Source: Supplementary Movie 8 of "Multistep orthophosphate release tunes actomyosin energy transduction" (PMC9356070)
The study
The authors ask how release of phosphate, a product of ATP hydrolysis, relates to the force-generating swing of the myosin lever arm. They combine molecular modelling, single-molecule fluorescence, kinetic models and high-speed atomic force microscopy (hs-AFM) of purified rabbit skeletal muscle proteins.

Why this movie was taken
It is one of the raw hs-AFM recordings (Movies 8-17) supplied for the studied conditions. Actin filaments lie on a mica-supported lipid bilayer with heavy meromyosin (HMM, a two-headed myosin fragment) added. HMM heads may bind one filament or bridge two roughly parallel ones. There is no fluorescent marker; the image is surface topography in a false-colour orange scale, normally brighter for higher points. Three recordings are shown side by side; the left and middle panels are black by the last frame, probably because those recordings are shorter. The clock runs from 0.5 to 20.0 s, about 0.5 s per frame. The white bar has no printed length. The caption does not name the condition: it could be ADP, ADP with metavanadate, ADP with para-aminoblebbistatin, or nucleotide-free, and whether the panels differ is unknown.

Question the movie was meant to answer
How are HMM heads arranged on actin filaments, and does their position or lever arm orientation change between frames?

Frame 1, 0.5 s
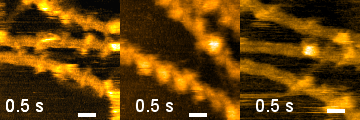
Actin filaments form the tracks here, two-stranded helical polymers lying on a lipid bilayer, and HMM supplies the motors: two heads, each with a catalytic domain that grips actin and a lever arm leading to a shared tail fragment. In the working cycle, ATP detaches a head, hydrolysis primes its lever arm, and rebinding to actin leads to phosphate release and the force-generating swing, whose order is the study's question. ADP, vanadate (a phosphate mimic) or blebbistatin can bias heads toward particular states; which applies here is unknown, so this recording tests where heads sit and whether they or their levers move.

At the start, the filaments are already laid out and probably carry HMM at uneven density. In the third recording, long stretches of actin look smooth and probably bare, while one tall particle on a filament is likely bound HMM or a small cluster. The raised link where a lower filament forks could be HMM bridging neighbours or simply crossing actin. In the second, a filament carries a row of regular bumps, either successive HMM heads or actin's own helical repeat. The first recording's filaments have ragged, knobby edges, consistent with several attached heads. No individual lever arm can be assigned an orientation yet.

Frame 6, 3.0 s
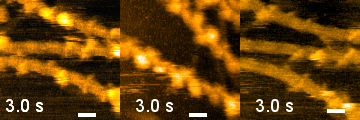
HMM is exchanging positions on actin within half a second to a second or so, while the filaments mostly hold their course. In the third recording, the tall particle stays on the middle filament through 1.0 s. By 1.5 s that site is lower, with a raised feature about half a bar length farther along, so the molecule either left or shifted; meanwhile a feature on the upper filament becomes tall. The link at the lower fork is gone by 1.0 s, leaving a knob that is still tall at 1.5 s and lost by 2.0 s. This favours HMM over the crossing filament I considered earlier.

In the first recording, tall spots come and go, and a large one appears on the upper filament at 3.0 s. Short streaks suggest heads or tails moving faster than the scan.

The second recording's first three bumps keep a spacing of about 1.1 bar lengths, but the fourth fades at 2.0 s, is nearly absent at 2.5 s and is back at 3.0 s. Bare actin's helix would not drop a single bump, so at least this one is probably HMM rebinding at the same site. Their tall neighbour on the other filament is missing at 2.0 s and returns lower at 2.5 s. Weak binding could explain this turnover, but so could tip contact. No lever swing is resolved.

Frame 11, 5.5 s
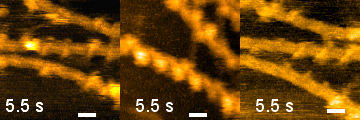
HMM keeps redistributing on some actin stretches while other sites hold, so residence time seems to depend on local attachment. In the first recording, the tall features on the upper filament fade by 4.0 s. On the middle filament one is high at 3.5 s, about 1.2 bar lengths nearer the left at 4.0 s, low or absent at 4.5–5.0 s, and prominent again the same distance farther left at 5.5 s. The field barely drifts, so the equal displacements hint at preferred sites along actin. This could be one molecule stepping between sites or different molecules binding in turn; half-second sampling cannot separate them. The lower filament's tall feature lasts until 4.0 s, then that stretch smooths.

The second recording's first three bumps barely move, as expected of stable heads or actin's helix, while the fourth is streaky at 4.0 s and lower at 5.0 s, so its grip is weaker. A faint strand between its two filaments becomes clearer from 3.5–4.0 s, possibly an HMM tail or a loose bridge.

In the third, the middle filament's tall feature subsides to one of three evenly spaced, slanted spurs that persist to 5.5 s. They may be bound heads; no reversal of slant, and so no lever swing, is resolved.

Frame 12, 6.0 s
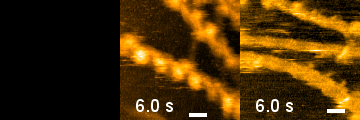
HMM on the third recording's middle filament is mostly keeping its place while the imaged area slides along the filaments. All three filaments shift together along their length by about 1.2 bar lengths between 5.5 and 6.0 s, so the raised, steeply angled feature near the middle filament's far end is probably the same central spur seen at 5.5 s, with its slant unchanged. The spur beyond it has left the view. Only the nearer spur has really altered: it is low and crossed by streaks, as expected of a weakly held head disturbed by the tip or moving during the scan. The contact between the upper two filaments moves by the same amount, so it too is unchanged on actin. The lower filament's bow toward its middle neighbour is largely a new stretch coming into view, so neither bridging nor a power stroke is needed to explain it.

The second recording's row of bumps holds its spacing despite streaks along one edge, so the regular array is still stable while something mobile may sit beside it. The first recording has ended; its blank panel says nothing about detachment, and the fate of its tall particle is unknown.

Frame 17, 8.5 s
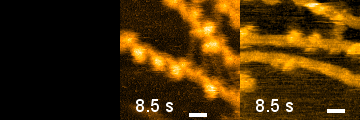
HMM heads are turning over at several sites on the second recording's lower filament, while its first three bumps stay put. At 7.0 s a bump appears at an empty site just beyond the fourth, as bright streaks cross the filament farther along; by 7.5 s the row's end bump, steady since the start, has gone. One molecule may have shifted between these sites, or the tip may have dislodged one while another landed. The fourth bump is then lost at 8.0 s, leaving a gap beside the newcomer, which persists. Such single losses and gains weaken a helix-only reading: these bumps are probably bound heads, perhaps spaced by actin's helix, which would present favourable sites at intervals (half-helical pitch about 36 nm, PMC11296705). On the other filament a particle arrives as a streak at 7.0 s, then stays as a distinct knob to 8.5 s, as if a mobile HMM attached firmly. Diffuse material fills the gap below it from 8.0 s, possibly mobile parts of HMM.

In the third recording, the middle filament's streaked spur is distinct again at 6.5 s, so that head had not detached for good. The field then slides along the filaments by nearly two bar lengths until 7.5 s, carrying spurs on both lower filaments with it; this is drift rather than stepping, and the spur still visible keeps its slant. After the drift stops, knobs gather on the middle filament's opposite edge at 8.0–8.5 s, probably newly bound HMM. No lever reversal is resolved.

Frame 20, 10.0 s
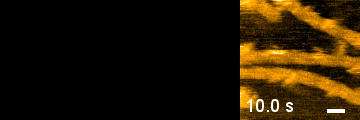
HMM is loosening from the third recording's middle filament while attachment on its lower neighbour holds. Both filaments shift together, so the displacement itself is drift, but the lower filament's spur keeps its place along actin and its slant, giving a reference. Against it, one knob on the middle filament is gone by 9.5 s while another stands farther left. This could be rebinding at a new site or exchange of molecules. Its neighbour stays put through 9.5 s, then breaks into streaks at 10.0 s, as expected of a weakly held head being moved by diffusion or by the tip.

Between the upper and middle filaments, a faint, streaky link persists and is a narrow strand by 10.0 s. It is probably a flexible HMM bridge, though which parts span the gap is unclear.

The second recording's row, including its gap, is unchanged through 9.5 s, so the empty site was not refilled before that recording ended. No lever swing is resolved.

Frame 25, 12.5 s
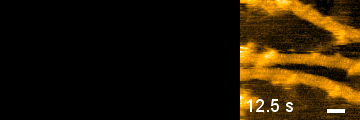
The flexible link between the third recording's upper and middle filaments lets go, probably an HMM whose hold on one filament failed while the other end stayed attached. The strand breaks into streaks at 10.5 s and is gone by 11.0 s. As it breaks, a tall particle appears on the upper filament near the link's old attachment and stays until 12.0 s. This could be the released HMM folding back onto actin or a second molecule landing there. From 11.5 s, a spur beneath it points toward the middle filament, and by 12.5 s the particle is lower while the spur remains. Faint material in the gap makes re-bridging possible, but no continuous strand has re-formed.

A knob on the middle filament's upper edge holds its place from 10.5 s, so firm and weak attachments coexist on the same actin. Farther left, tall knobs gather and the gap to the lower filament partly fills from 11.0 s, perhaps through new HMM cross-links. No lever swing is resolved; the spur could equally be a rearranged or newly bound head.

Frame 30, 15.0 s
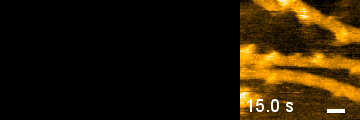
One HMM is probably keeping its grip on the third recording's middle filament while its parts move about that fixed site. The knob held there since 10.5 s becomes a tall slanted feature at 13.5 s, sinks at 14.0 s, is rounder at 14.5 s and shows two adjacent peaks by 15.0 s. The peaks could be its two heads, a head and its lever, or a second molecule landing beside it. The 13.5 s and 15.0 s shapes slant the same way, so I see no lever reversal.

Farther along, HMM on the upper filament briefly bridges the gap again. A tall particle is back on the spur left by the broken link at 14.0 s; at 14.5 s it is gone and a strand from the spur reaches the middle filament, a little lower than the link seen at 10.0 s. By 15.0 s the spur is compact and the gap is clear, so this contact lasted under a second. Elsewhere on the upper filament, a tall particle appears at 13.5 s, is gone at 14.0 s, and a streaked one returns near that site at 15.0 s, perhaps rebinding or a different HMM.

The lower filament's mid-length spur, which had kept its place since before 10.0 s, is lost at 13.0 s. Other bumps there then shift or vanish between frames, while the spur farther along mostly holds, again showing site-dependent binding.

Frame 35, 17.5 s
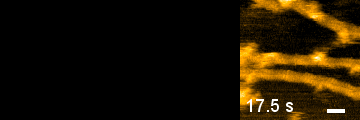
HMM is bridging the third recording's upper and middle filaments again, weakly. The upper filament's spur and the middle filament's long-held knob face each other across the gap. Streaks appear between them at 15.5 s, then a faint diagonal strand from 16.0 s, lower than the brief link at 14.5 s. It thins through 17.0 s and is faintest at 17.5 s, so the contact does not strengthen with time. Probably a flexible part of one HMM is catching the second filament, though contact between two molecules would look similar. A second link, from this knob to the lower filament, is visible only at 15.5–16.0 s.

On the lower filament, attachment changes in jumps. A bump is replaced by a spur farther along at 15.5 s, which stays until 17.0 s; by 17.5 s that site is smooth and a similar spur stands farther still. The middle filament's knobs barely move, so drift cannot explain this. Both displacements are about 1.3 bar lengths, so HMM may be rebinding at favourable sites along actin's helix, but exchange of molecules fits equally. The spurs keep a similar slant, with no resolved lever swing.

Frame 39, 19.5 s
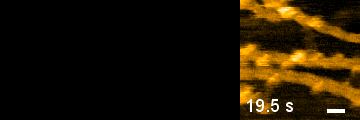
The renewed HMM bridge between the third recording's upper and middle filaments fails before it becomes firm. The upper filament's spur is gone at 18.0 s, leaving smooth actin and streaks in the gap, while the middle filament's long-held knob stays. By 18.5 s that knob's site is lower and a taller particle sits about 1.1 bar lengths farther left. The upper filament's raised feature keeps its place along the scan, so this is not drift. Probably HMM rebound nearby after losing its second anchor, but exchange of molecules fits too. The particle then holds through 19.5 s, ending slanted and two-peaked, perhaps showing two heads. A faint column spans the gap from 18.5 s, possibly a new, mobile link.

On the lower filament, two recurring sites trade occupancy. At 18.0 s the spur's site is empty and a bump stands about 2.5 bar lengths to its left; at 18.5 s only the spur's site is filled; at 19.0 s the left site is filled again, with a streaked bump beside the spur's site; and by 19.5 s both carry HMM. Two filled sites in one frame mean more than one attachment, which weakens any reading of the earlier jumps as one molecule stepping and favours reversible binding. No lever swing is resolved.

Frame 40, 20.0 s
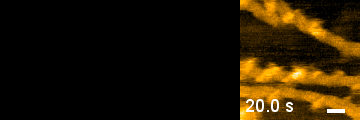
HMM on the third recording's middle filament ends the movie firmly held: the tall, two-peaked particle keeps its place along actin and its slant, as does the lower filament's spur. The filaments all shift the same way, but the two lower ones shift more than the upper one. Drift during the line-by-line scan would stretch the gap like this, so I would not read it as motors pushing filaments apart.

Looser contacts have gone. The faint column between the upper and middle filaments is absent, so that possible link never became a stable bridge. Toward the left, a narrow gap now separates the middle and lower filaments where streaks joined them, perhaps because mobile HMM let go.

Knobs along the middle filament's upper edge now form a roughly even row, several slanting alike, as expected if heads bind favourable sites along actin's helix. Over the movie, HMM binding turns over from site to site, but no lever swing is resolved.

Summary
Actin filaments are tracks with repeated binding sites, and HMM attaches to them by two heads whose lever arms join a shared tail. ATP normally drives detachment and repriming of the lever; here the nucleotide condition is unknown. Over 20 s the filaments mostly kept their course while HMM, seen as knobs and spurs, turned over at individual sites. Knobs on the first recording's filaments came and went until it ended after 5.5 s. In the second, three probable heads kept a spacing of about 1.1 bar lengths; the fourth bump dropped out at 2.0–2.5 s, returned at 3.0 s and was lost at 8.0 s, while a new bump arrived at 7.0 s and the end bump was gone by 7.5 s. In the third, a probable HMM bridge between the upper and middle filaments let go by 11.0 s, re-formed briefly at 14.5 s, was weak at 16.0–17.5 s and failed at 18.0 s. A knob held from 10.5 s until about 18.0 s, while other sites changed every half second. Drift carried the third field about three bar lengths along the filaments between 5.5 and 7.5 s; this and other shared shifts were probably not motor-driven sliding.

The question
The movie answers this partly. HMM sits as rows of knobs (second recording, 0.5–9.5 s; third, 20.0 s), as isolated spurs, and probably as flexible bridges (10.0 and 14.5 s). Occupied positions do change: the second recording's row loses and gains single bumps at 2.0–3.0 and 7.0–8.0 s, and the third's lower filament changes sites at 15.5, 17.5 and 18.0–19.5 s while neighbouring knobs stay put, so drift cannot explain it. By 19.5 s two of those sites are filled at once, which argues against one stepping molecule, but stepping, rebinding and exchange cannot be fully separated at half-second sampling. Lever arm orientation is not answered: spurs mostly keep a similar slant, heads and levers are not distinguished, and no reversal is resolved. Absence of a visible swing does not show that none occurred.

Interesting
First, sites empty and refill at regular places. The second recording's fourth site refilled within about a second at 3.0 s but stayed empty from 8.0 to 9.5 s; the third's lower filament and the first's middle filament change sites by about 1.2–1.3 bar lengths. Actin's helix repeats every 36 nm or so (PMC11296705) and may favour certain sites, but the bar has no printed length. Confidence is moderate, because few events were seen. A calibrated bar and drift-corrected dwell times along many filaments would test this.

Second, the bridge recurs between the same two filaments. One head may stay anchored while its partner searches the gap, keeping HMM close enough to rebind. Confidence is low, since two separate molecules could meet there. Single-headed S1, which cannot bridge by two heads, and two-colour labelled heads would test it.

Third, the third recording's middle filament looks smoother early than at 20.0 s, but drift brought a new stretch into view by 7.5 s. On that stretch, knobs stand at several of the same places at 8.0–8.5 s as at 20.0 s, and one site was mostly empty in between. HMM can bind actin cooperatively in other work (PMC5071871), but this looks more like sites being reused than steady recruitment. Confidence is low, since the tip may redistribute HMM. Following one stretch at varied HMM concentration and tip force would help.

